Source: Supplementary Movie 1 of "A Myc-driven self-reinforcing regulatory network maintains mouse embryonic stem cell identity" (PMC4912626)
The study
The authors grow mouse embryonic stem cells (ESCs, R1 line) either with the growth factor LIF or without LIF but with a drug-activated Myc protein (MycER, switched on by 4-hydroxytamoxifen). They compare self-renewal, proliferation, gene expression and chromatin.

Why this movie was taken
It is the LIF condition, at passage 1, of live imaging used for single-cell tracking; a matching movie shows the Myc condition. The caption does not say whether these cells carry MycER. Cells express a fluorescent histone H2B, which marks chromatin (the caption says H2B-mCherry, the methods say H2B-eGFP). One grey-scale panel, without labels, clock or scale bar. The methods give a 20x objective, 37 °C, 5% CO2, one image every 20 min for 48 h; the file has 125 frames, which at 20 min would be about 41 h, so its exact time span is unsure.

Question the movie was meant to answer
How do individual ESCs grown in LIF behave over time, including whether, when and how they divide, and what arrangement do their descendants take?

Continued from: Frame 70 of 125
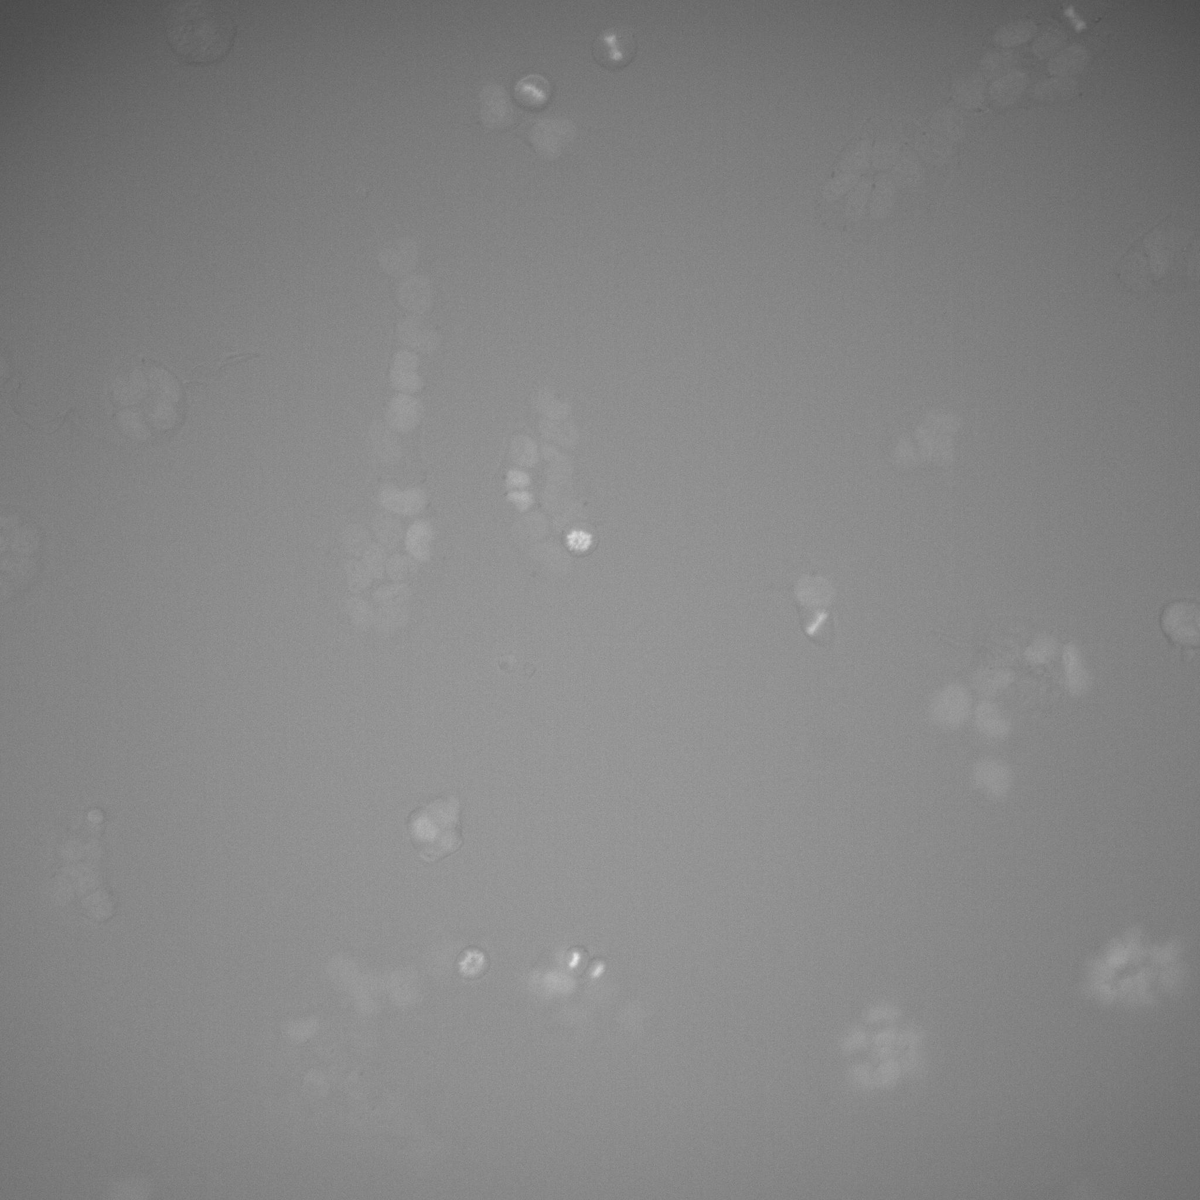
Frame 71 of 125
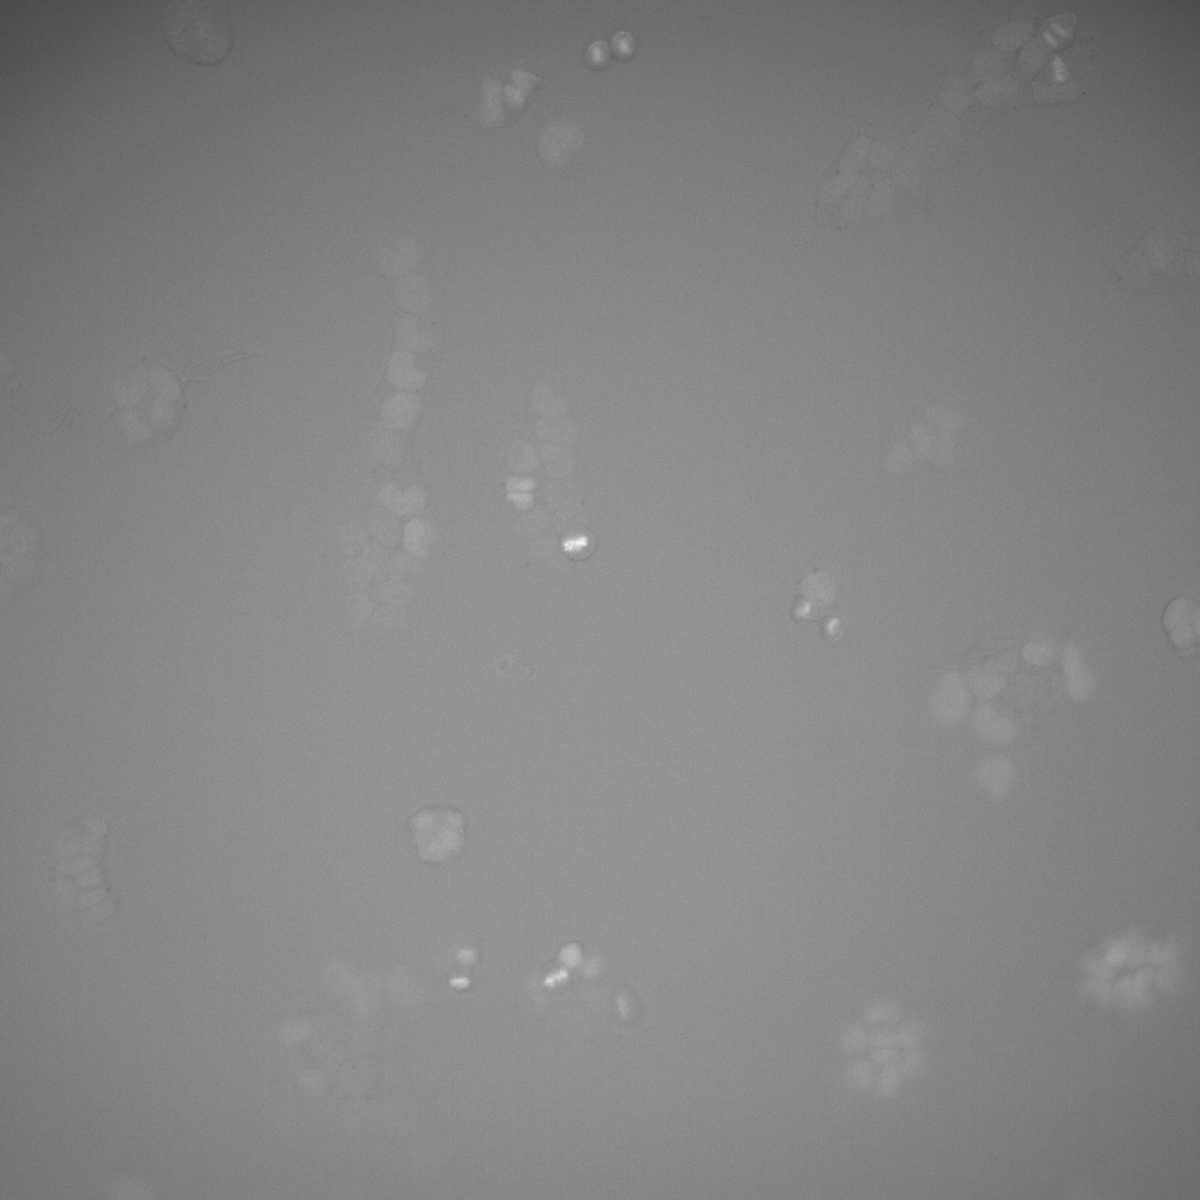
The mitotic wave reaches anaphase in many ESCs at once, and the metaphase-to-daughters step fits within one 20-min interval. At the top, one plate became two rounded daughters; its relative's plate apparently became two nuclei already decondensing. In the pair right of centre, the dividing cell produced daughters across its plate's axis while its sister stayed in interphase. Near the bottom, a face-on ring split into two condensed sets, while in the adjacent group the two newborn nuclei decondensed as a neighbour formed a plate. The upper-right colony shows anaphase bars beside a new plate, so divisions remain staggered even among neighbours.

The central colony's rosette is edge-on again, with no clear separation about 1 h after its plate first appeared, whereas its sister took about 40 min or less from plate to anaphase. Its spindle probably keeps rotating in the rounded cell, perhaps while the spindle checkpoint delays anaphase.

The compact colony, lower left of centre, drew back into a smooth, lobed mass without condensed fragments, making apoptosis unlikely and fitting cells that re-adhere after dividing.

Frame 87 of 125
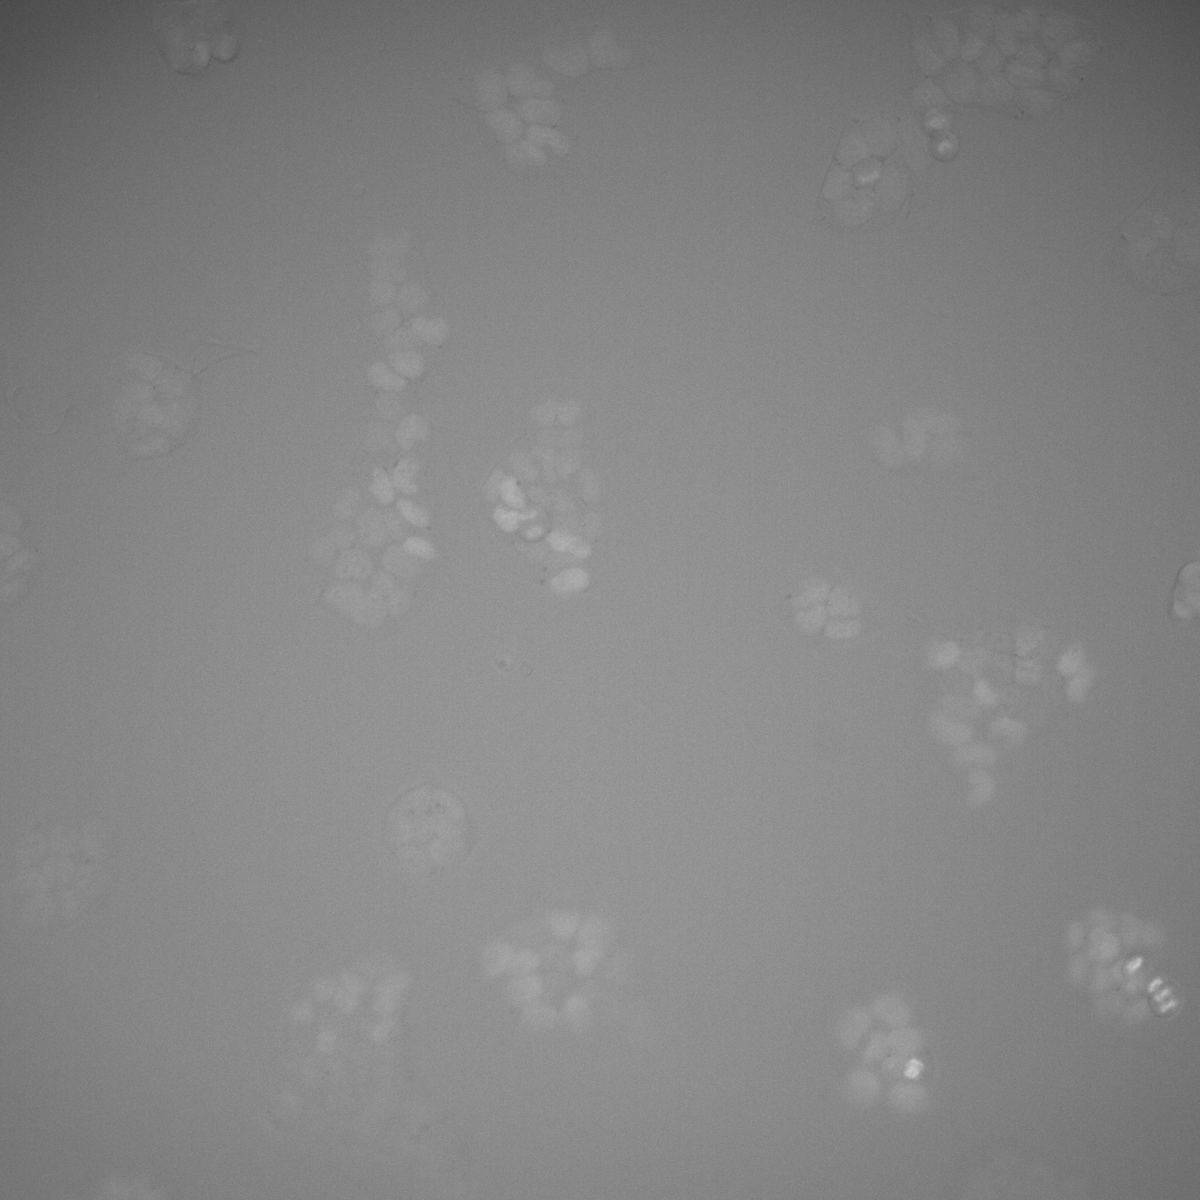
Most ESCs complete another round of division over roughly 5 h, and adhesion is now keeping their daughters in colonies. In the right-hand group, mitoses pass from cell to cell over about 3 h: two upper cells condense first, then the left cell forms a plate, then the lowest cells divide, and finally the elongated right-hand cell. Its widely spaced daughters touch again within about 1 h. If these cells came from the divisions before frame 49, their cycle was about 9 to 12 h. The left-hand chain divides in a tighter burst, and several sisters lie side by side, so it broadens. In the central colony, several dimmer cells divide over the same period while the bright daughters born around frames 69 to 72 stay in interphase.

The central rosette cell separated at frame 72, about 80 min after its plate appeared, and decondensed, so its delay was temporary. Right of centre, the interphase sister divided just after the last note, about 40 min behind the other, making a compact quartet. The separate nuclei now visible in the lower-left-of-centre colony fit completed division rather than apoptosis.

At lower right, parallel condensed bars suggest neighbouring mitoses, while most other colonies are back in interphase: timing is shared locally, not across the culture.

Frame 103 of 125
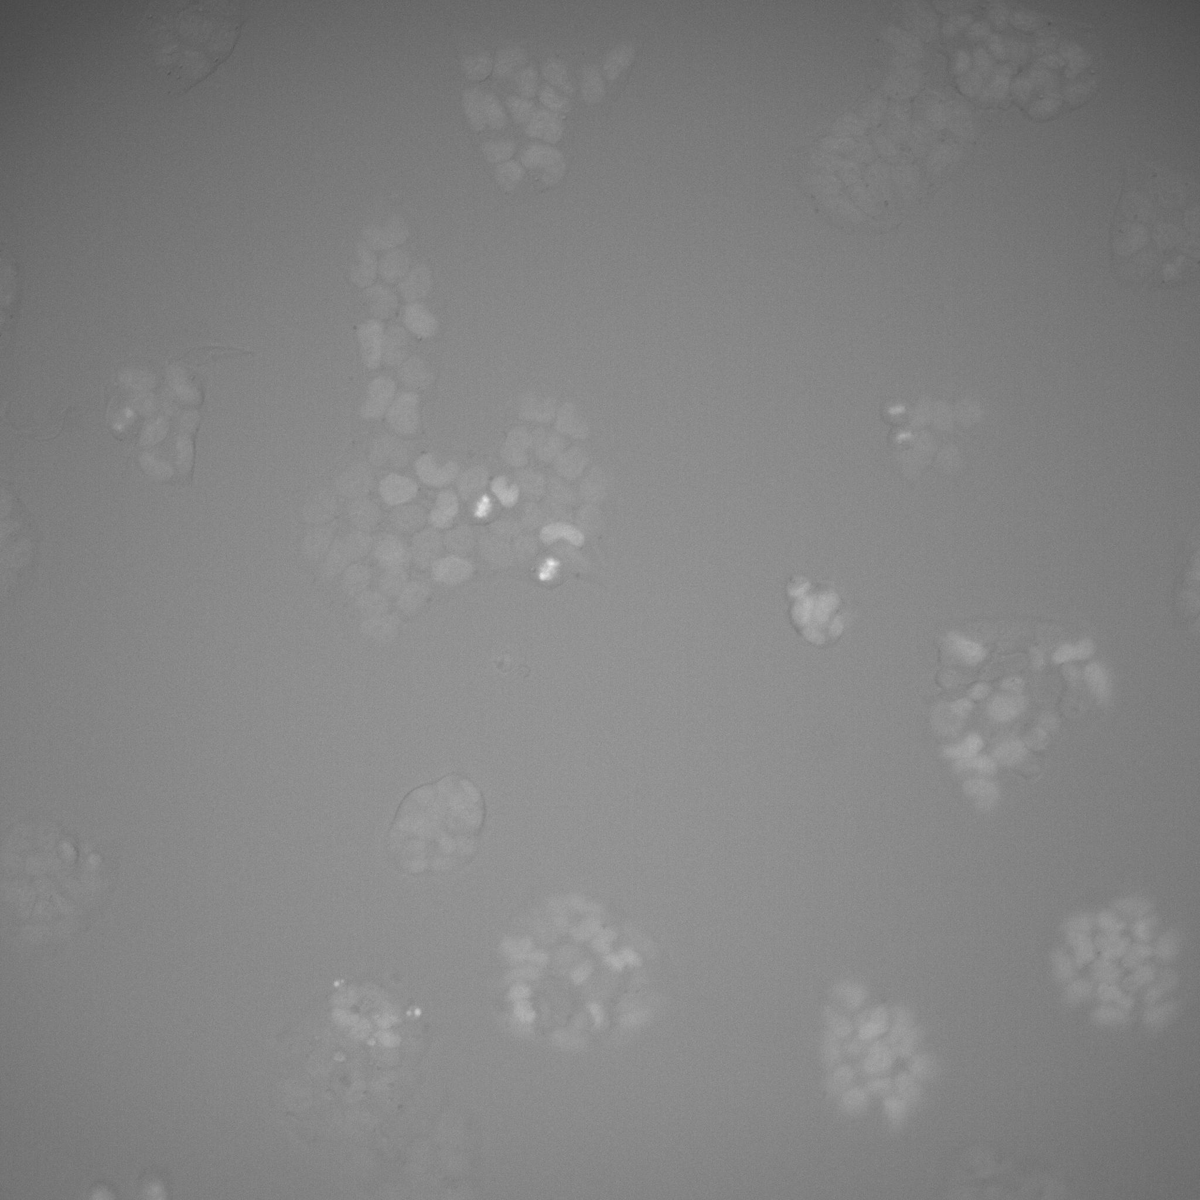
Colonies now grow by locally grouped divisions, and neighbouring colonies are merging. Mitosis passes from colony to colony: several cells at lower right and in the base of the left-hand chain divide first, then the bottom-centre group over about 2.7 h, overlapping with the top group, whose cells divide within about 1.7 h. Nearly all are back in interphase now, so related cells seem to keep some shared timing, probably from common birth times.

The left-hand and central colonies have closed their gap within about 4 h, as dividing and spreading cells came into contact, so the joined colony is probably multiclonal. One bright cell at its junction and another at the lower margin condense chromatin while their likely sisters stay in interphase. They probably descend from the divisions near frames 69 to 72, suggesting a cycle of about 11 h and sister timing that drifts.

The quartet's cells condensed one after another over about 2 h, with a plate and then two face-on rings, roughly 9 to 10 h after their own birth. Its rounding and lobing therefore mostly reflect mitosis, now giving about twice as many nuclei. At lower left, a rounded cell with several bright fragments was followed by small bright bodies at the colony's edge that persisted for about 2 h, suggesting dying cells' chromatin.

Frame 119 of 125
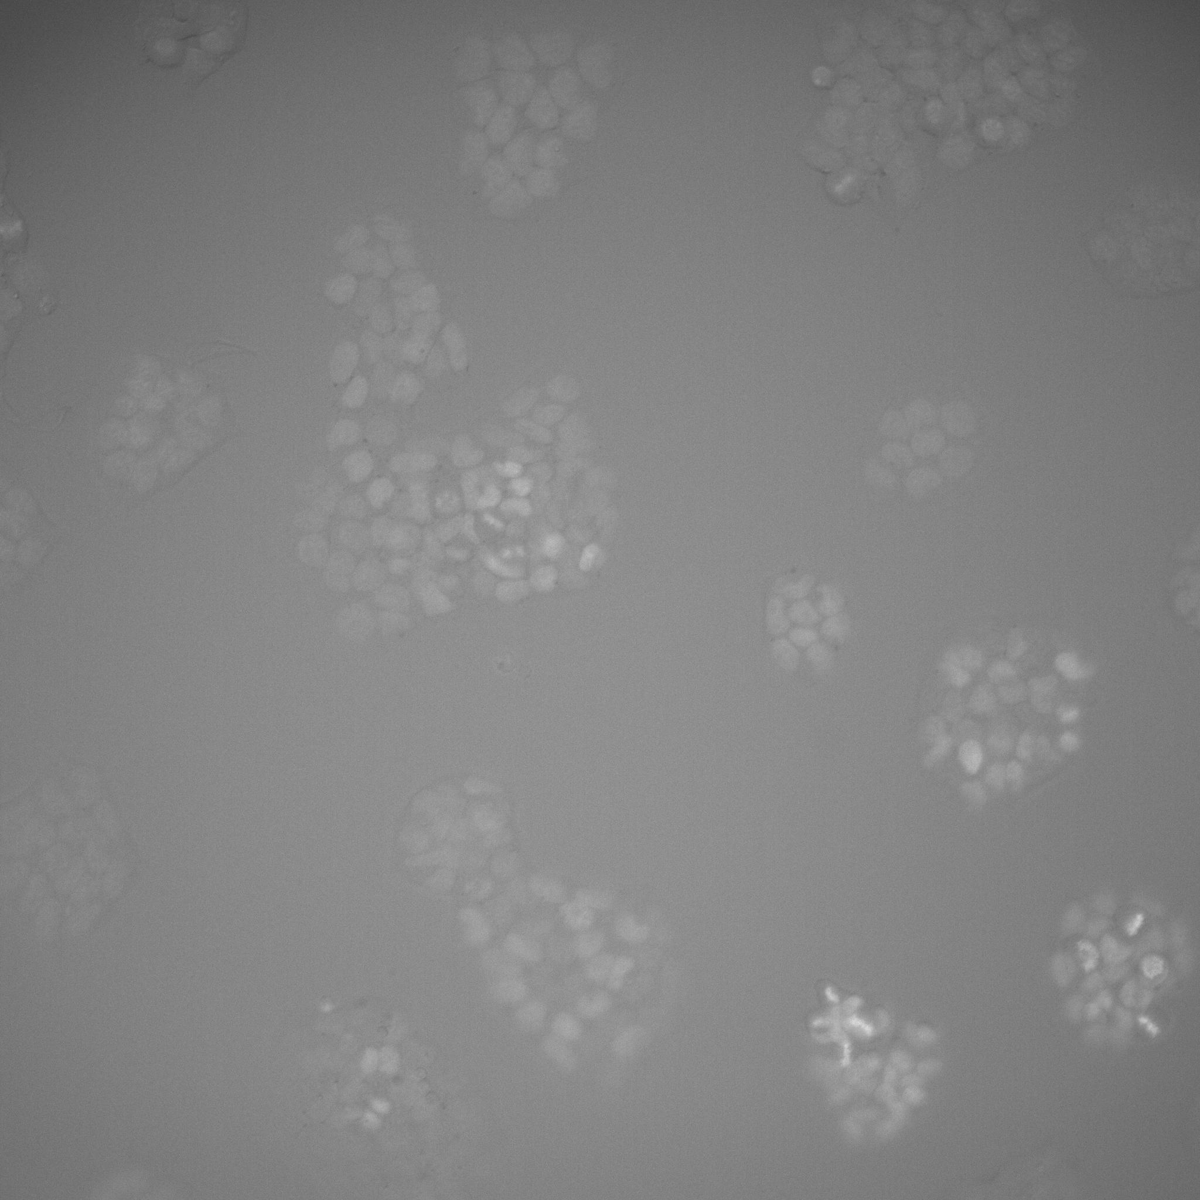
The ESCs are still cycling without visible slowing, and local mitotic bursts now enlarge and join colonies. The merged colony and the right-hand group divided first, mainly within the first 3 h. The lower-right colony stayed in interphase for about 3 h more; a first plate then appeared near its middle, and within about 20 min four cells were condensed. Mitoses moved through its lower end, and several plates now cluster at the opposite end. Its right-hand neighbour divided cell by cell and now holds at least four condensed figures. Both colonies showed divisions near frames 85 to 92, so another round here suggests a cycle of about 9 to 10 h.

In the merged colony, the two condensed bright cells and their bright relatives divided, one after holding its plate for about 1 h. Their smaller nuclei form a patch among dimmer cells, as expected if daughters stay local after founders' colonies merge. The oval colony and its bottom-centre neighbour also met, probably by growth and spreading.

The former quartet has opened into eight or nine distinct nuclei, as expected after one round of division. At lower left, the earlier fragments faded. A new bright body then appeared just outside the colony and is fading at its edge, and dark debris with condensed fragments appeared inside, so limited death is likely.

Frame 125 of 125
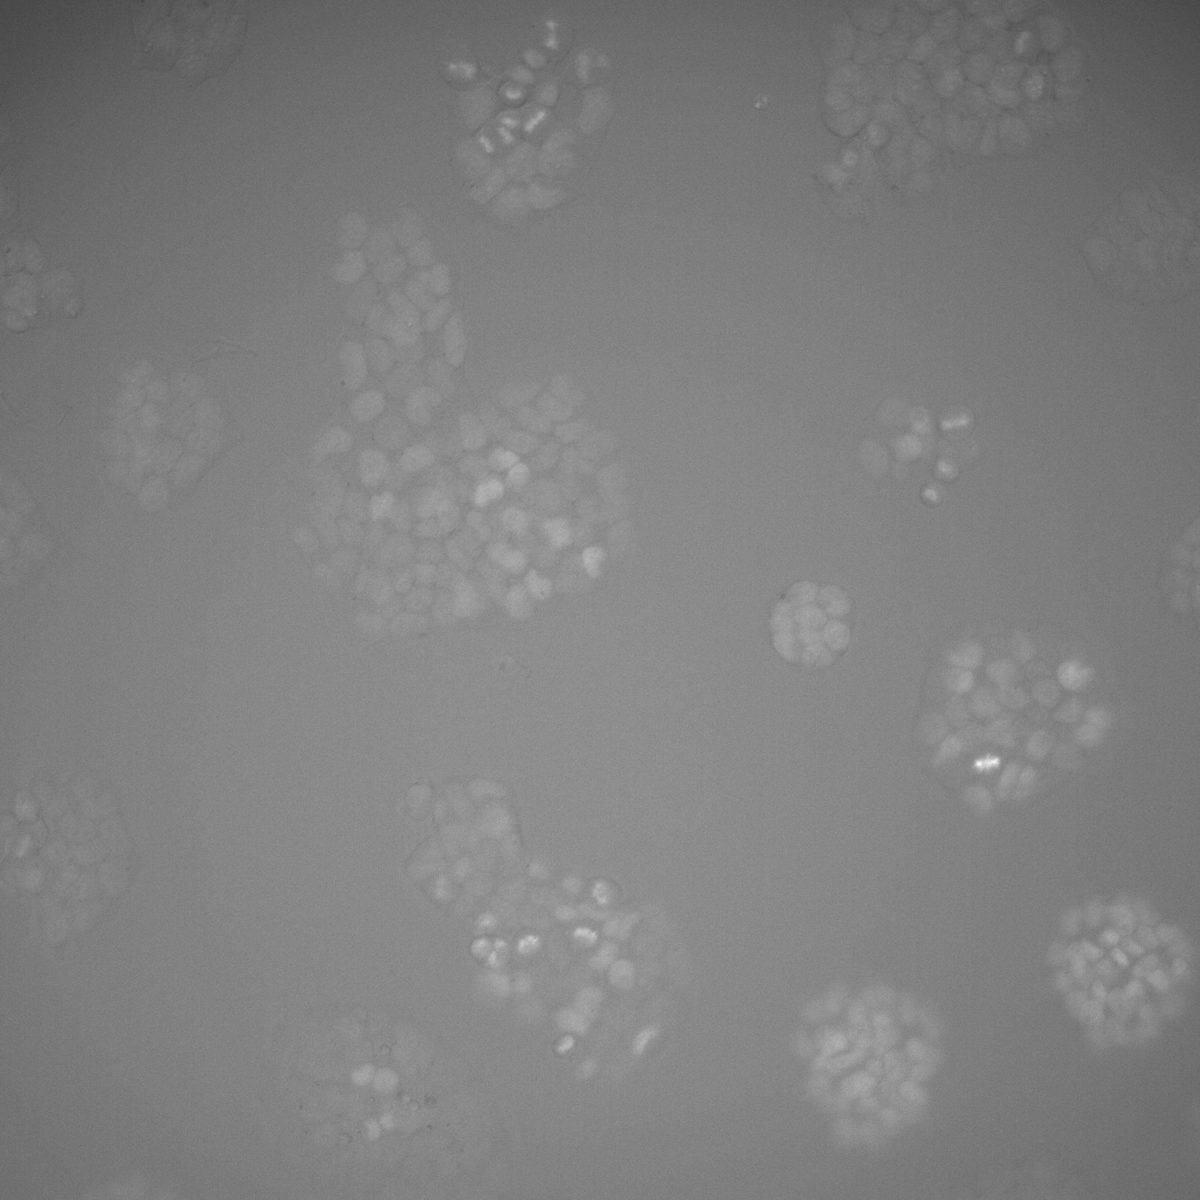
The ESCs end the movie still proliferating, with the mitotic burst passing to other colonies. At lower right, the clustered plates resolved into interphase nuclei within about 40 min. The neighbouring colony finished more gradually, with single plates persisting for at least 20 min before giving way to daughters. The top colony stayed in interphase for about the first hour, then went from its first plate to many plates and separating chromatin sets within 40 min. The bottom-centre group is dividing over the same period, and the small colony at the upper right has begun too. The top and bottom-centre groups also overlapped in the previous round, about 26 frames earlier, suggesting a cycle near 9 h and inherited timing, although a shared environmental cue is possible.

In the right-hand group, one large, bright nucleus, probably in G2, condensed into a plate while its neighbours stayed in interphase.

The small compact colony right of centre has drawn in to a round outline again without visible mitosis. It last rounded when its cells divided about 8 to 9 h ago, so it may be nearing its next round, or adhesion and cortical tension may be tightening it. Overall, scattered founders have become cohesive, sometimes merged colonies with little visible death; H2B alone cannot show whether they remain pluripotent.

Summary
Mouse ESCs in LIF turned from scattered single cells into cohesive colonies through repeated rapid division, with adhesion increasingly outweighing migration. Times assume 20 min per frame. At 0 h, about two dozen rounded founders had not yet spread. By about 5 h (frame 17) they were attaching, and some had divided; one probably died, its chromatin condensing into a crescent that never decondensed. Up to about 16 h (frame 49), sisters either stayed paired or migrated apart, so early clusters could mix clones.

H2B then showed successive rounds of chromatin condensation, metaphase plates, anaphase and decondensation, with metaphase to separated daughters often taking 20 to 40 min, and an hour or more in a few cells. Cells followed from birth to division mostly took about 9 to 11 h, and up to about 14 h in one bright lineage; other work reports 11 to 14 h in serum and LIF (PMC6541595). From about 23 h (frames 70 and 71), divisions came in local bursts, and daughters mostly stayed in place. Colonies touched and merged by about 34 h (frame 103), and divisions continued at 41 h (frame 125). In other work, LIF-STAT3 signalling supports self-renewal and E-cadherin holds ESC colonies together; neither was measured here.

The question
The movie answers the question partly. It clearly shows that most ESCs that attach divide repeatedly, by ordinary mitosis into two daughters, without visible slowing: plates and separating chromatin appear in frames 49, 70, 71, 103 and 125. Relatives divide at similar but not identical times, even when they have moved apart: the sisters born at frame 17 divided within 20 min of each other about 10 h later. Arrangement is also clear: early daughters may separate and sometimes rejoin, whereas later ones remain in compact or chain-like colonies, some formed by merging (frames 87 to 125).

Exact cycle lengths, complete pedigrees and death rates are less certain, because nuclei crowd, some lie out of focus and the frame interval is unsure. H2B does not report pluripotency, and LIF's role cannot be judged without comparison conditions.

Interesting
First, mitoses cluster within colonies across successive rounds. The top colony, from one founder, divided near frames 13, 43, 71, 99 and again from 123. Common birth times and inherited cycle length could explain this, as strong sister correlations in other ESC cultures suggest (PMC6541595), or local signals could. I am fairly sure of the clustering but not its cause. FUCCI reporters with lineage barcodes could compare sisters with unrelated neighbours in mixed colonies.

Second, bright H2B cells pass their brightness to progeny, leaving a bright patch in the merged central colony (frames 103 and 119). This suggests stable differences in reporter expression and limited cell mixing. This lineage also cycled in about 11 to 14 h, against about 10 h for a dim neighbouring lineage, and two of its cells held a plate for about 1 h. That could be clonal variation or a cost of high H2B; one lineage cannot decide. Multicolour founders with graded reporter levels would test these ideas.

Third, the small colony right of centre ends with only eight or nine nuclei, yet it did not cycle slowly. It grew from one daughter of a founder that divided at frame 12, whose sister joined the neighbouring group, and it doubled near frames 40, 71 and 100. Its size therefore reflects how few cells started it, not weaker growth. Its strongest rounding coincided with mitosis, but the final rounding had no visible mitosis; cortical tension is a guess. Longer filming, with myosin II inhibition, would help.

